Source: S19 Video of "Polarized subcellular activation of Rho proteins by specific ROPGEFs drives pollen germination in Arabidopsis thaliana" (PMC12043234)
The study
The authors ask which ROPGEFs, the proteins that switch on the small GTPases called ROPs, act during pollen germination in Arabidopsis thaliana. They film fluorescently tagged proteins and sensors in living pollen grains placed on solid germination medium containing 24-epibrassinolide, in wild type and in gef mutants.

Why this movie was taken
It shows a reporter of ROP activity in pollen of gef8-cΔ1, a CRISPR-Cas9 deletion mutant of GEF8; a companion movie shows the same reporter in wild type (Col-0). The reporter, CRIB4-mCit, is the CRIB domain of RIC4, which binds active GTP-bound ROPs, fused to the yellow fluorescent protein mCitrine and driven by a GEF12 promoter fragment. Yellow shows where the reporter is. Single panel, confocal, with one pollen grain in the centre and parts of neighbouring fluorescent objects at the edges. One frame every 30 s, 41 frames; the printed clock runs from -15.0 to 5.0 min relative to a reference point chosen by the authors. Scale bar 10 µm.

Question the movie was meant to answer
In a pollen grain lacking GEF8, where is the active-ROP reporter, and does its distribution or the grain's shape change over time?

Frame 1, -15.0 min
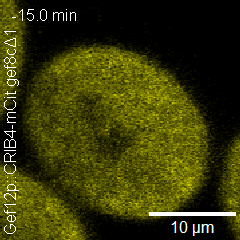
The pollen grain is a vegetative cell, packed with cytoplasm and enclosed in a stiff wall, that carries the sperm cells. To germinate it must choose one patch of plasma membrane and direct secretion there until a tube breaks out. In pollen and other plant cells, ROP GTPases mark such patches: ROPGEFs load them with GTP, and active ROPs then steer actin and exocytosis. Here CRIB4-mCit binds GTP-loaded ROPs, so local ROP activation should draw the reporter from the cytosol to the membrane. The mutation removes GEF8, so the test is whether this grain can still build an active-ROP domain, and whether its shape changes with it.

At the start, the grain is hydrated and rounded, about 20 µm across, with no bulge or tube. The reporter fills the cytoplasm, and no stretch of the cell edge stands out as a cap; everywhere the edge is dimmer than the cytoplasm just beneath it. The cytoplasm is not perfectly even, because the upper-right half already carries about 1.4 times the signal of the opposite half, but this difference is deep and diffuse, unlike membrane binding. The two weaker patches in the interior probably mark nuclei, sperm cells or vacuoles that exclude the reporter. The grain therefore shows no membrane polarity in this optical section, although weak ROP activity, or a patch above or below this plane, would be missed.

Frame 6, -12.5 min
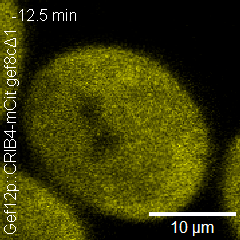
The grain still builds no active-ROP domain: over these 2.5 minutes CRIB4-mCit stays mostly cytosolic, and no membrane stretch gathers a lasting cap. The mild excess in the upper-right half neither grows nor shrinks. The side of the grain facing the right-hand neighbour looks somewhat richer in reporter at the end, but this zone is diffuse, reaches microns into the cytoplasm, and similar patches have come and gone along the periphery. Shifting cytoplasm or organelles that exclude the reporter probably explain it better than ROPs becoming GTP-loaded at the membrane, which should give a thin signal that persists in one place.

The interior is not static. The two reporter-poor bodies stay next to each other, and the more central one shifts by a little over a micrometre, consistent with slow cytoplasmic movement in a living grain, though slight focus drift could contribute. The outline keeps its shape, so there is no sign of wall yielding or tube emergence. The absence of a cap this early cannot yet be attributed to losing GEF8.

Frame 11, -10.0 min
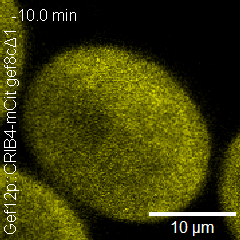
The grain's interior is reorganising, but CRIB4-mCit still shows no membrane domain of active ROP. Reporter-rich cytoplasm now fills a broad zone on the grain's upper and right side, leaving the opposite half poorer. The contrast between the halves builds gradually over these 2.5 minutes, from about 1.4-fold to 1.6-fold. The zone runs several micrometres inward and is strongest beneath the edge rather than along it, so it probably reflects where reporter-accessible cytoplasm lies, with organelles or storage material displacing it elsewhere. ROP-GTP binding should instead concentrate the reporter in a thin layer at the membrane.

The two reporter-poor bodies keep drifting and then lose their separate outlines, blending into one diffuse, weaker region, as if nuclei or vacuoles were moving out of the optical plane; focus drift could do the same. The richer patch facing the right-hand neighbour has spread into the broader zone instead of sharpening, which supports reading it as shifting cytoplasm. The grain stays rounded, with no bulge. Whether this cytoplasmic asymmetry foreshadows a germination site cannot yet be told.

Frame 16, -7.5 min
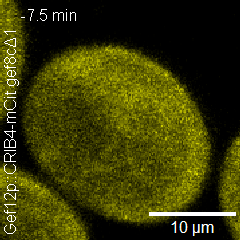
The grain begins to collect CRIB4-mCit at its upper-right edge. Until -9.0 min this edge is dimmer than the cytoplasm beneath, as along neighbouring stretches. From about -8.5 min it brightens step by step, and by -7.5 min it is slightly brighter than the cytoplasm just inside. The neighbouring stretches change little, so a general change of focus is an unlikely cause. This could be the first reporter recruited to the membrane by active ROPs, but the layer is faint and spread along a long arc rather than gathered into a cap. Displaced cytoplasm squeezed against the cortex could look similar; persistence in one place would favour ROP activation.

The cytoplasm behind it keeps shifting. Through -8.5 min the reporter is strongest a few micrometres beneath the edge, and by -7.5 min that zone has thinned by roughly a tenth, leaving a diffuse patch reaching toward the grain centre. The bias between the halves nevertheless holds at about 1.7-fold, so the asymmetry is a standing arrangement whose details fluctuate. The outline is unchanged, so the wall shows no sign of yielding.

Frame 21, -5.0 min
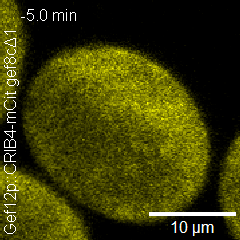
The grain concentrates CRIB4-mCit in a thin layer along a short stretch of its upper-right edge, the clearest sign so far of ROP-GTP at the membrane. The layer peaks at -7.0 to -6.5 min, when the edge is about 1.35 times as bright as the cytoplasm one to two micrometres inside; flanking stretches stay dimmer than the cytoplasm below them. It is roughly 5 µm long at -7.0 min, narrows by -6.0 min, and is weaker but still detectable at -5.5 and -5.0 min in the same place. Part of the later loss of contrast comes from the cytoplasm beneath refilling with reporter. A thin signal fixed in one place for more than two minutes fits membrane recruitment better than cytoplasm pressed against the cortex, though that remains possible. If it is ROP activity, another GEF must have supplied it without GEF8; whether its weakening reflects GEF8 loss needs the wild-type comparison.

Meanwhile reporter-rich cytoplasm builds up several micrometres inside the same side, and the bias between the halves rises to nearly twofold. Cytoplasmic bias and membrane layer thus share one side of the grain. The outline does not bulge.

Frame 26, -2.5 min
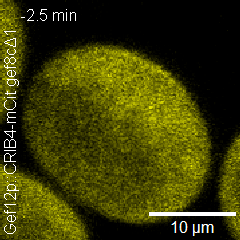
The grain keeps a weak reporter layer on the same short stretch of its upper-right edge, so the candidate active-ROP domain lingers while it wanes. CRIB4-mCit there is again distinctly brighter than the cytoplasm beneath at -4.5 min, about 1.2-fold, and then hovers near or slightly above it through -2.5 min, always above the flanking stretches. With its start near -8 min, the layer has held its position for more than five minutes. Such persistence makes chance accumulations of cytoplasm less likely and suggests that a GEF other than GEF8 keeps activating ROP there weakly and unevenly.

The cytoplasmic bias also persists, with the upper-right half about 1.9 times as rich as the opposite half and little movement of the boundary. Because this richer zone is several micrometres deep, it probably reflects where organelles and stores leave room for cytosol, rather than reporter bound to ROP-GTP. Rising reporter beneath the edge also makes the layer harder to distinguish, so the membrane may lose less reporter than the fading contrast implies. The outline shows no bulge, so neither layer nor bias has yet led to visible wall yielding.

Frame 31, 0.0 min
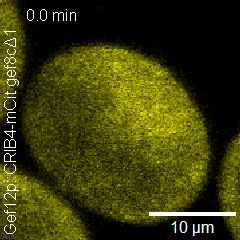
The grain loses its membrane layer while its cytoplasm becomes still more one-sided. The upper-right edge is now slightly dimmer than the cytoplasm beneath and only a little above the flanking stretches, so the candidate ROP-GTP domain of the last minutes has nearly gone from this section. Much of the change is contrast: the reporter at the edge falls modestly while the cytoplasm just under it fills in. Any ROP activity left there is therefore too weak to separate from cytosol.

By 0.0 min the strongest CRIB4-mCit signal forms a broad mass a few micrometres beneath the edge, and the upper-right half is about twice as rich as the opposite half. This bias has grown almost steadily since about -12 min, so it looks like a sustained rearrangement of cytosol and reporter-excluding contents. It could be early organisation toward a germination site, but its depth argues against bound ROP-GTP. A small richer patch near the right-hand neighbour recurs from -1.0 to 0.0 min, but it is too diffuse to call membrane recruitment. The wall does not visibly bulge, so the authors' reference time coincides with no obvious cap or tube emergence in this optical section.

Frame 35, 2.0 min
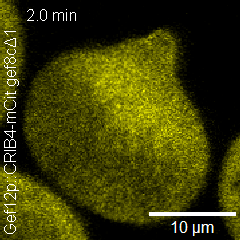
The grain germinates: its wall yields at the upper-right side and turgor probably drives the cytoplasm out into a young tube. The outline begins to give by a few tenths of a micrometre at 0.5 min and about 0.7 µm at 1.0 min; a faint shoulder appears at 1.5 min, and by 2.0 min a blunt protrusion stands roughly 4 µm out. The slow start followed by a jump suggests that a locally weakened wall stretched first and then gave way. The protrusion keeps a clear boundary and no contents spill, so this is outgrowth rather than bursting.

The tube emerges within about 1 µm of where the thin reporter layer was centred between -7 and -4 min. This match supports reading that layer as a real ROP-GTP domain that marked the germination site, although it faded before the wall gave. The tube also emerges from the reporter-rich side, so the cytoplasmic bias pointed the same way. CRIB4-mCit is weaker in the protrusion than in the cytoplasm behind it, with only a short, faint rim near the tip and no strong cap. Germination in this grain therefore does not require GEF8 or a strong active-ROP domain at the moment of breakout; other GEFs could still guide it.

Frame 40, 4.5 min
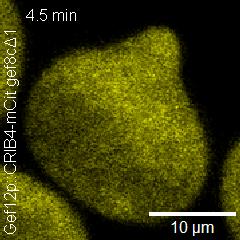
The young tube consolidates instead of racing out. After the abrupt emergence its tip gains only about 0.3 µm, nearly all by 2.5 min, while the protrusion fills out into a dome roughly 5 µm wide and then holds its shape. A fast outbreak followed by near-arrest fits turgor first pushing through a weakened wall, with further extension waiting on secretion. In other wild-type Arabidopsis pollen, tubes likewise begin as a slow bulge for about 12 minutes before rapid tip growth [PMC4404733], so the pause need not come from losing GEF8; growth out of this plane could also hide some elongation. The grain body draws in by about 0.3 to 0.5 µm along much of its outline, consistent with pressure relaxing or water leaving as the wall opens, though a slight focus change could contribute.

The dome also fills with CRIB4-mCit, richest at 3.0 to 3.5 min and somewhat weaker by 4.5 min, so its low signal at 2.0 min was only transient. The enrichment occupies the dome's interior rather than a thin layer at its membrane. Inflowing cytosol therefore explains it more simply than ROP-GTP binding, although weak apical ROP activity could be masked. Behind it, the one-sided cytoplasmic mass becomes more diffuse, consistent with redistribution toward the tube.

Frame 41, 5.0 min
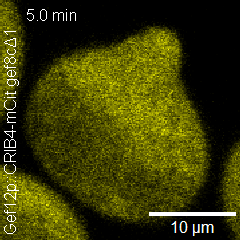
The young tube does not visibly lengthen in this last half minute; the tip and flanks of the dome stay where they were, so the slow phase after breakout continues. CRIB4-mCit remains throughout the dome's cytoplasm, with a slightly richer spot just behind the tip. That spot is diffuse, no larger than earlier flicker, and does not follow the membrane, so it is not good evidence for an apical ROP-GTP domain.

The grain body keeps its reporter-rich cytoplasm on the tube side and its poorer region opposite, still about twofold, so the bias eased only slightly after emergence.

Overall, this grain lacking GEF8 formed a faint reporter layer at the membrane from about -7.5 to -2.5 min, let it fade, and then broke out at that same place. Another GEF probably supplied enough ROP activity to mark the site. In the companion wild-type grain a similar layer at the germination site is sharper and remains visible, though weakened, until about 0 min. The difference fits GEF8 strengthening or stabilising the domain, but one grain of each cannot establish it.

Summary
A pollen grain germinates by choosing one patch of its edge, where ROP GTPases switched on by ROPGEFs are thought to direct actin and secretion, until turgor pushes a tube through the wall. This grain lacks GEF8. At -15.0 min it is rounded, with CRIB4-mCit throughout the cytoplasm, about 1.4 times richer on the future tube side. That bias grows from about -12 min to roughly twofold by 0.0 min and never disappears. From about -8 min a thin layer gathers at the edge on that side, peaks at -7.0 to -6.5 min, wanes unevenly through -2.5 min and is nearly gone by 0.0 min; it is the best evidence for membrane-bound ROP-GTP. The wall begins to give at 0.5 to 1.0 min, and by 2.0 min a protrusion stands roughly 4 µm out, within about 1 µm of the layer's centre. It becomes a dome by 2.5 min, fills with reporter, and barely advances through 5.0 min, while the grain body draws in slightly.

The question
The reporter is mainly cytosolic throughout, biased toward the tube side and later filling the dome; these signals are micrometres deep and do not follow the membrane. In addition, a thin layer lies at the edge from about -7.5 to -2.5 min, exactly where the tube later emerges. Its position and persistence make a weak active-ROP domain the likeliest reading, although the movie shows reporter, not ROP itself. No cap is visible at breakout or in the dome. The shape changes clearly, from rounded to tube-bearing between 0.5 and 2.0 min. In the companion wild-type grain the layer is sharper and lasts until about 0 min, but one grain of each cannot show that GEF8 loss weakens the domain, and out-of-plane activity could be missed.

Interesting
1. The membrane layer forms, fades and is followed several minutes later by outgrowth at the same spot. ROP may act early to mark the site and direct wall softening, then be dispensable at breakout; or activity may continue below detection. Place and order are well supported in this grain, the cause is not. In wild-type pollen, vesicles also accumulate transiently under the future site several minutes before germination [PMC4404733], so the two may be linked. Co-imaging CRIB4 with a vesicle marker and a plain membrane marker would test this.

2. The cytoplasmic bias precedes the layer and predicts the tube side. A similar bias appears in the companion wild-type grain, so it probably does not result from losing GEF8. Large organelles or stores may move away from the site; focus or grain tilt could contribute. Z-stacks with a free fluorescent protein and organelle markers, with and without actin inhibitors, would separate these.

3. Breakout is abrupt, then extension nearly stops. Stored turgor may drive the first push and secretion limit later growth; slow initial bulging is usual in wild-type pollen [PMC4404733]. Moderately sure of the timing, less of the cause. The protrusion is also reporter-poor when it first appears, as it is in the companion wild-type grain, perhaps because vesicles fill it or because it is only partly in focus. Changing medium osmolarity and imaging wall, vesicle and free cytosolic markers in 3D would help.

